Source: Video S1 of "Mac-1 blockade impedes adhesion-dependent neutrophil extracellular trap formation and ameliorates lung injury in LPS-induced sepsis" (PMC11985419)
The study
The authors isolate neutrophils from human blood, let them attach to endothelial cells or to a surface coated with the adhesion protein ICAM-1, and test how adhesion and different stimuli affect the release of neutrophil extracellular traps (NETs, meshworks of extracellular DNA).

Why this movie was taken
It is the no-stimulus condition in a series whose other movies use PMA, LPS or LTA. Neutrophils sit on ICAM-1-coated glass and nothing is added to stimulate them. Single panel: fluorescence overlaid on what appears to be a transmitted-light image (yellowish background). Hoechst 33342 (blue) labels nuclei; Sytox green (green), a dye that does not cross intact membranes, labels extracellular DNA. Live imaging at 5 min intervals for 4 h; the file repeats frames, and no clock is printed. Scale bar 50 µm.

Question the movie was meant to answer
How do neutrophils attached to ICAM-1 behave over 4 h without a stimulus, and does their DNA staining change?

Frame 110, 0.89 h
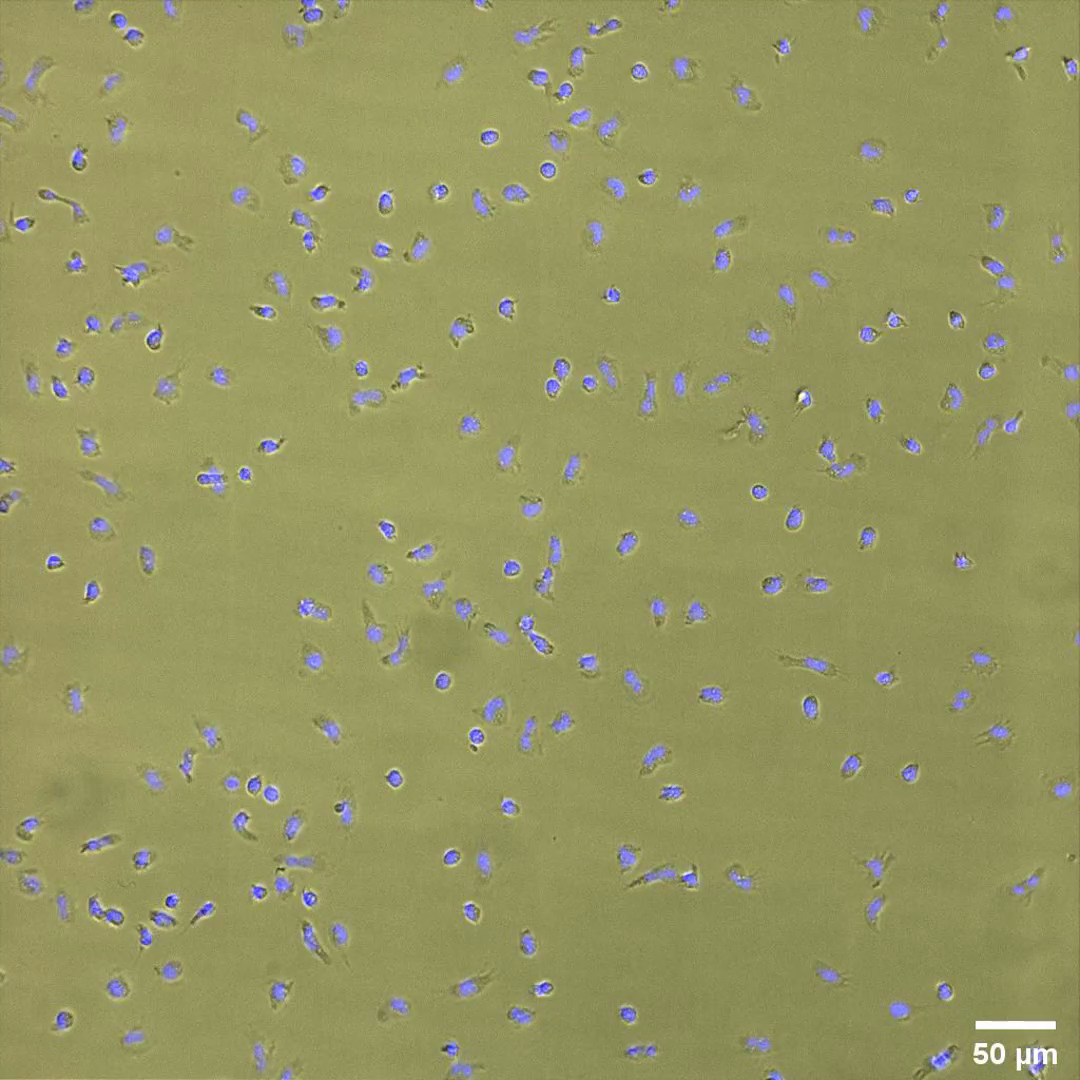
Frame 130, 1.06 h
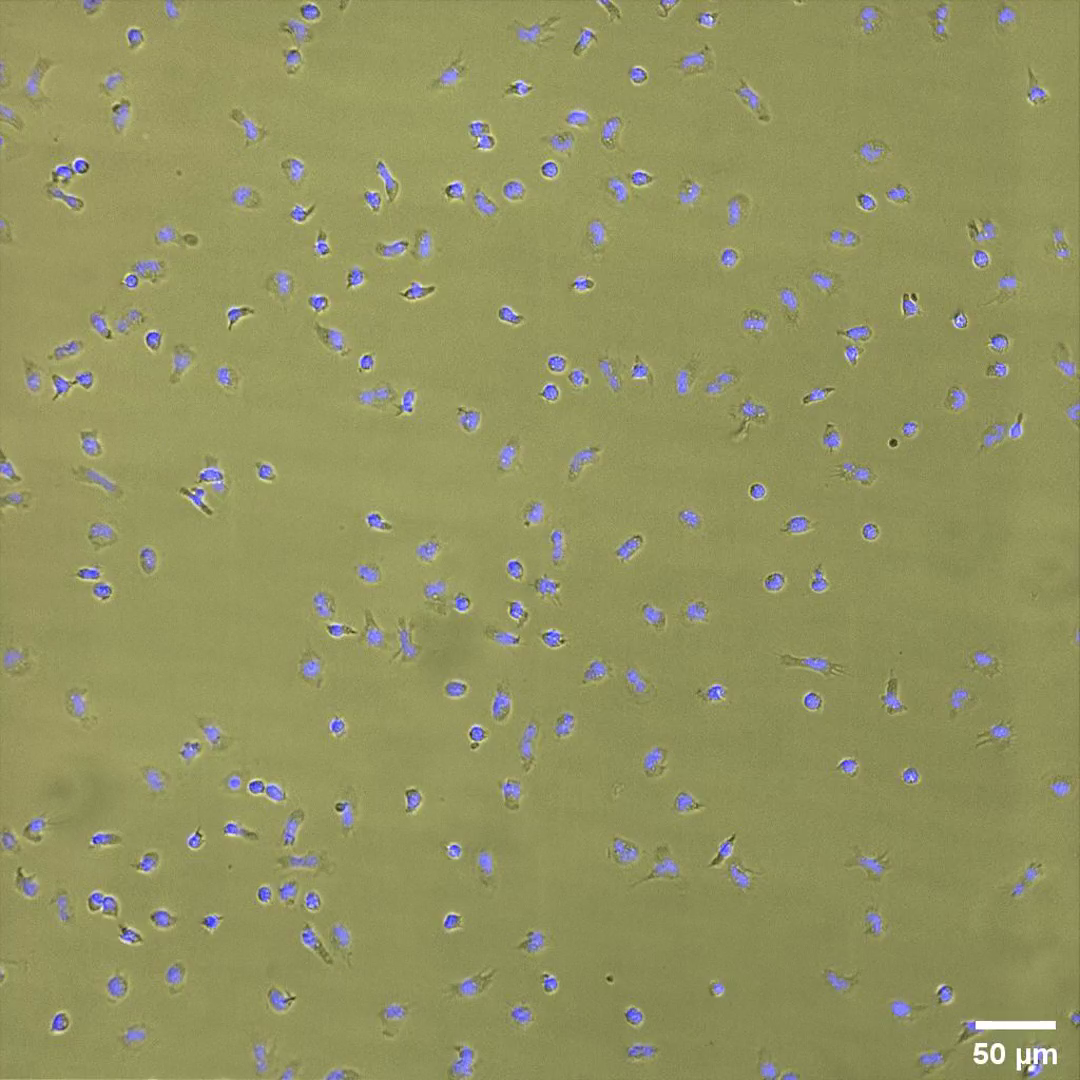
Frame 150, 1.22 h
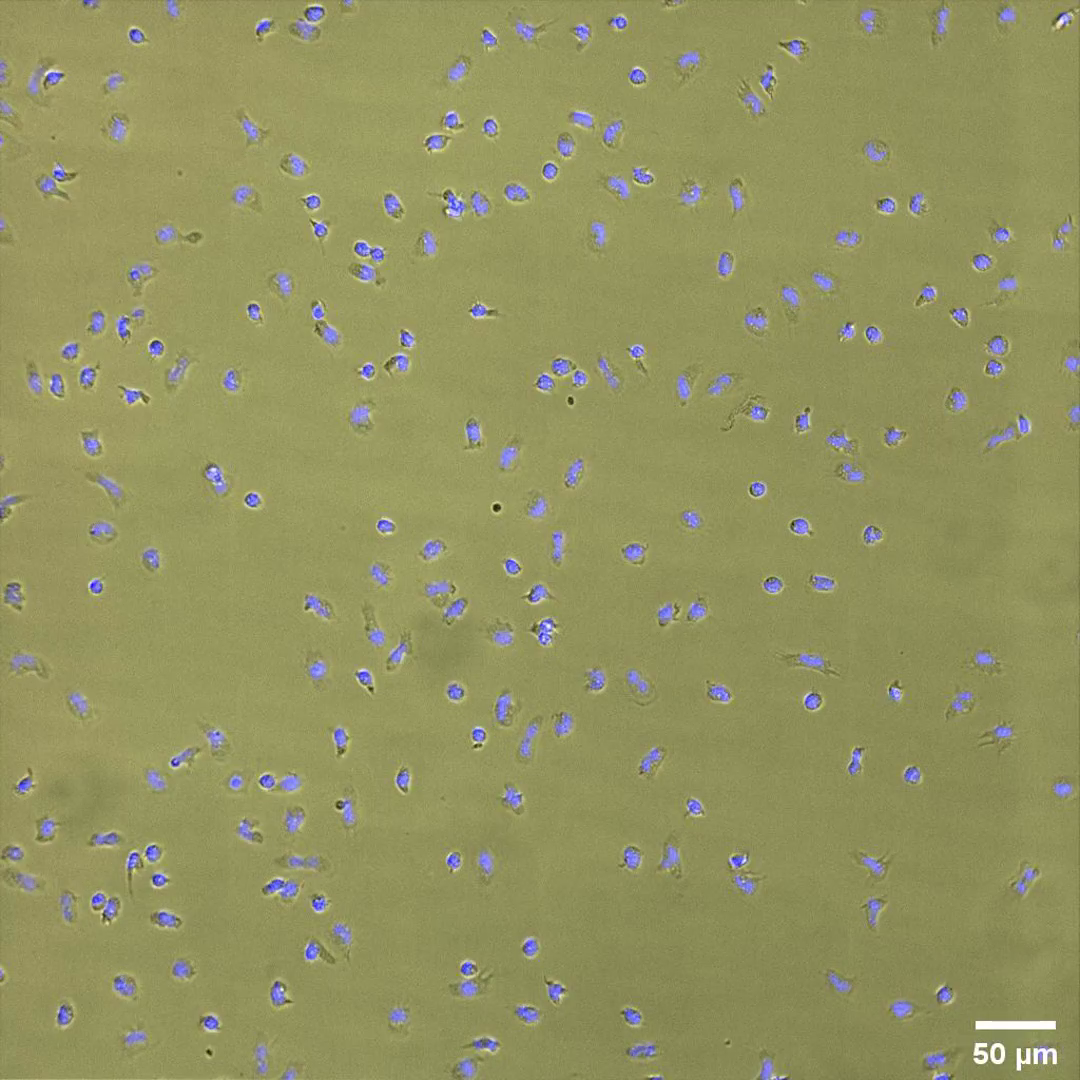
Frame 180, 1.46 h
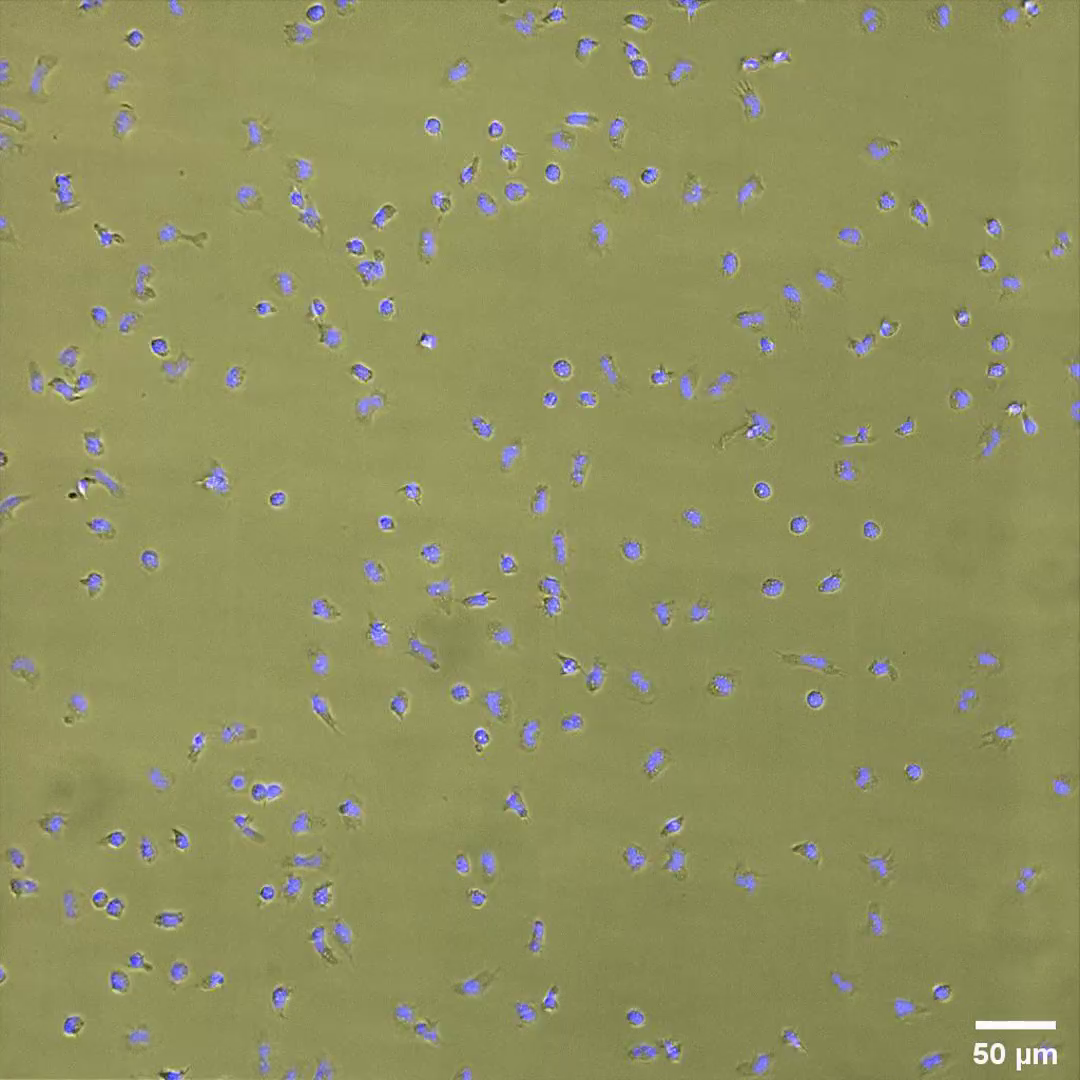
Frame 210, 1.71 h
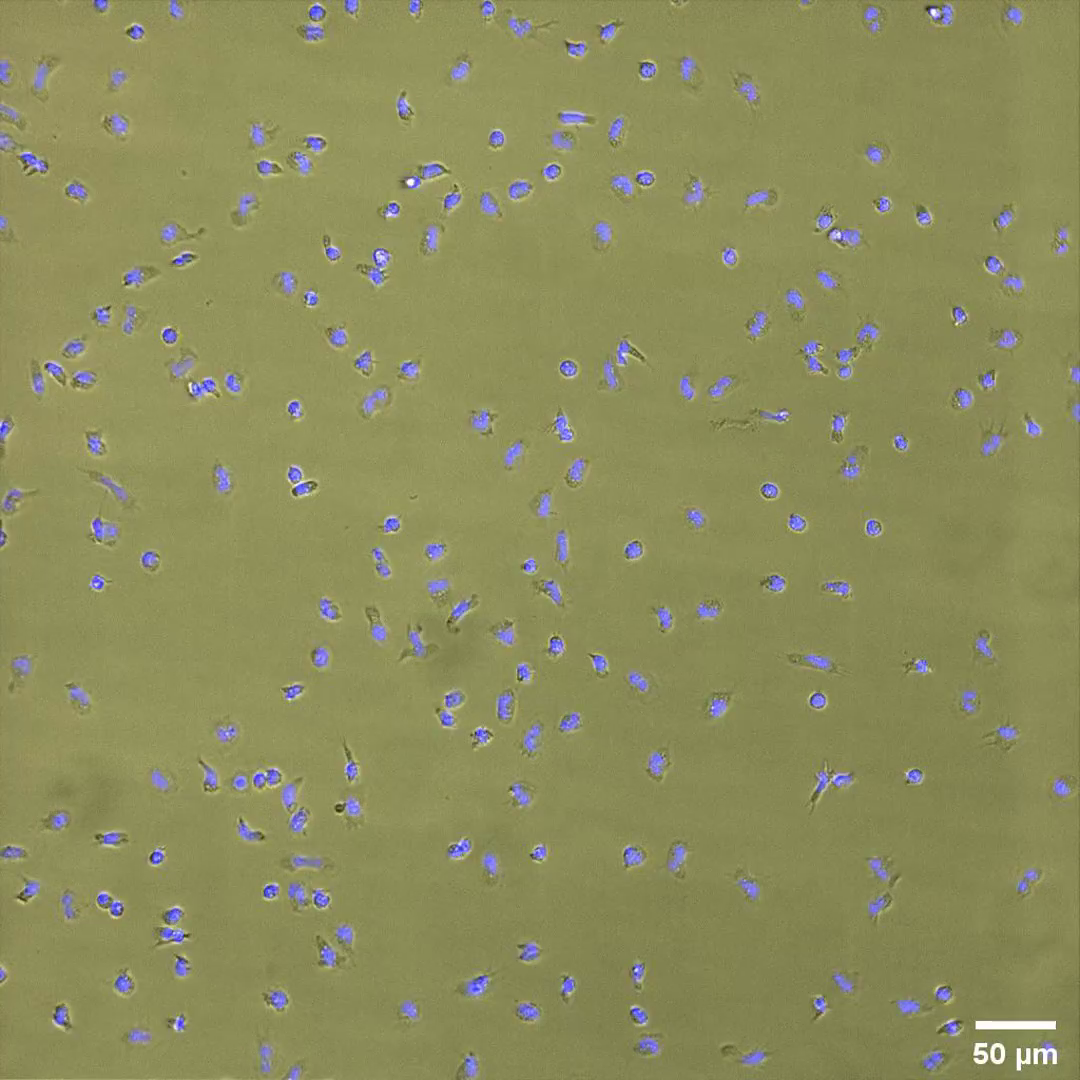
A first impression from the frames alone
Hours of nuclear condensation, then sudden chromatin expansion minutes before Sytox entry. Frames show: the nucleus rounds by about 0.8-0.9 h and stays a dense, contained body of roughly 7 µm for more than 2.5 h. Between about 3.54 and 3.68 h it loses the dense core, pales and widens to about 11 µm. It first looks faintly Sytox-tinted at about 3.77 h and is clearly positive by 3.84-4.00 h, with Hoechst almost lost. Established knowledge: chromatin swelling before rupture is known from NET formation, while long condensation is typical of apoptosis. Inference: the cell may switch from an apoptosis-like state to chromatin expansion, or swell osmotically just before secondary lysis. This two-phase order is not the simple 'unstimulated cell leaks' account and could mimic NET formation in endpoint assays.

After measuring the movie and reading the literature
Unstimulated neutrophil dies like stimulated ones
In a no-stimulus control, one white blood cell kept its nucleus in a tight ball for over two and a half hours, swelled it within five minutes, and became leaky about 15 minutes later, in the same order as 2 cells given LPS and 8 of 9 given LTA.

What cannot be tested comes first: no apoptosis or NET marker was imaged in these cells, there is no unlit control, and the movie ends before any DNA web could appear. What follows concerns the order of events in one cell.

In the control movie a neutrophil stops crawling, and by about 50 min its bilobed nucleus is a single dense ball. It remains so for about 160 min. Its free side gives a width of 7.3-8.2 µm at 19 consecutive time points to 210 min, then 9.5 and 10.1 µm. The Hoechst peak falls while the integrated signal is kept, and the dark core disappears in the same interval. Sytox is at background through 225 min and rises from 230 min as Hoechst collapses. So swelling leads dye entry by about 15 min. The whole-circle measurement does not show this jump, because a neighbour touches the cell. Of the three Sytox-positive cells in the movie, only this one shows the full order, and three of three other compact nuclei examined never expanded by 4 h.

The other movies give it meaning. By eye, two isolated LPS cells and eight of nine LTA cells pass from compact ball to sudden expansion to Sytox. Nine of ten PMA cells expand first, but none forms a single ball. The automatic detector agrees only in part, with zero or failed lags in several PMA and LTA cells. With Mac-1 blocked the pattern was not found, among only six persistent onsets. Three cells elsewhere light up without clear expansion, the pattern expected of plain leakage.

I read the control cell as a rare spontaneous case of the death that the paper counts as NET formation (about 60%). Apoptosis followed by secondary lysis remains open (about 30%). The trigger is unknown; imaging light is a real candidate, since UVA and blue light induce NETs.

In the parts read, the paper says only that unstimulated cells failed to make NETs, with endpoint plots. Expansion before rupture is established. What is left is an unstimulated case, and a long compact stage not described in the passages opened. With one movie per condition, that stage is a lead to measure, not a result.

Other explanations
1) Apoptosis-like compaction, then osmotic swelling and secondary lysis: about 30%. For: single dense ball for about 160 min. Against: no fragmentation or blebbing seen, and the same compact stage precedes expansion in LPS and LTA cells. That is not decisive, since those cells could be dying the same way. Untested: needs caspase or annexin.
2) Light- or dye-driven death as the TRIGGER (compatible with either of the above): UVA and blue light induce NET formation (PMC6823194), and Hoechst and Sytox were excited every 5 min. Only 3 cells became Sytox-positive, so any effect is small. Untested.
3) Damage or attempted engulfment by the touching neighbour: about 7%. Contact from 175 min, swelling at 215 min; contacts at 105-115 min had no effect.
4) Overlap, defocus, identity swap or encoding: about 3%. The free side widens; the neighbour stands apart at 215 and 225 min and stays sharp.
5) Leak first, swelling second: not supported at 5 min resolution, but Sytox below display threshold before 225 min cannot be excluded in a contrast-stretched overlay.

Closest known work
Nearest, PMC6138659 (opened): chromatin expands within minutes, membrane ruptures later; PMA means 56, 82 and 116 min; also LPS and ionophore. Same order. Left as different: no stimulus was added here, and a compact single ball precedes expansion where that paper describes a lobulated nucleus.
PMC10418979 (opened): segments fuse as swelling begins under PMA or ionophore; no stable compact stage in the passages read; fixed cells.
PMC6823194 (opened): UVA or blue light alone induces NETs, including live imaging with Hoechst.
PMC6079026 (opened): ApoNETosis after UV; no single-cell two-step timing in the passages read.
PMC9679651 (spontaneous NETosis; abstract opening only, not opened): could already cover the spontaneous case.

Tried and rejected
Automatic search for stationary compact nuclei in Video1: too permissive, so no frequency is given. Full-circle diameter of the target: contaminated by the neighbour, replaced by its free side. Automatic swelling detector: missed the target and several LTA/PMA cells and disagreed with one LTA strip. Selection: LPS, 7 of 12 onsets viewed, of which 2 were isolated and stationary throughout, 1, (857,36), suggestive but overrun by neighbours, and the rest clustered or arriving from elsewhere. LTA, 10 of 16 onsets viewed, one of them drifting debris; those positive by 20 min and two or more near the image edge were left out. PMA, every third interior late onset, 10 of 45. Defocus, splicing and neighbour-induced death considered and not supported.

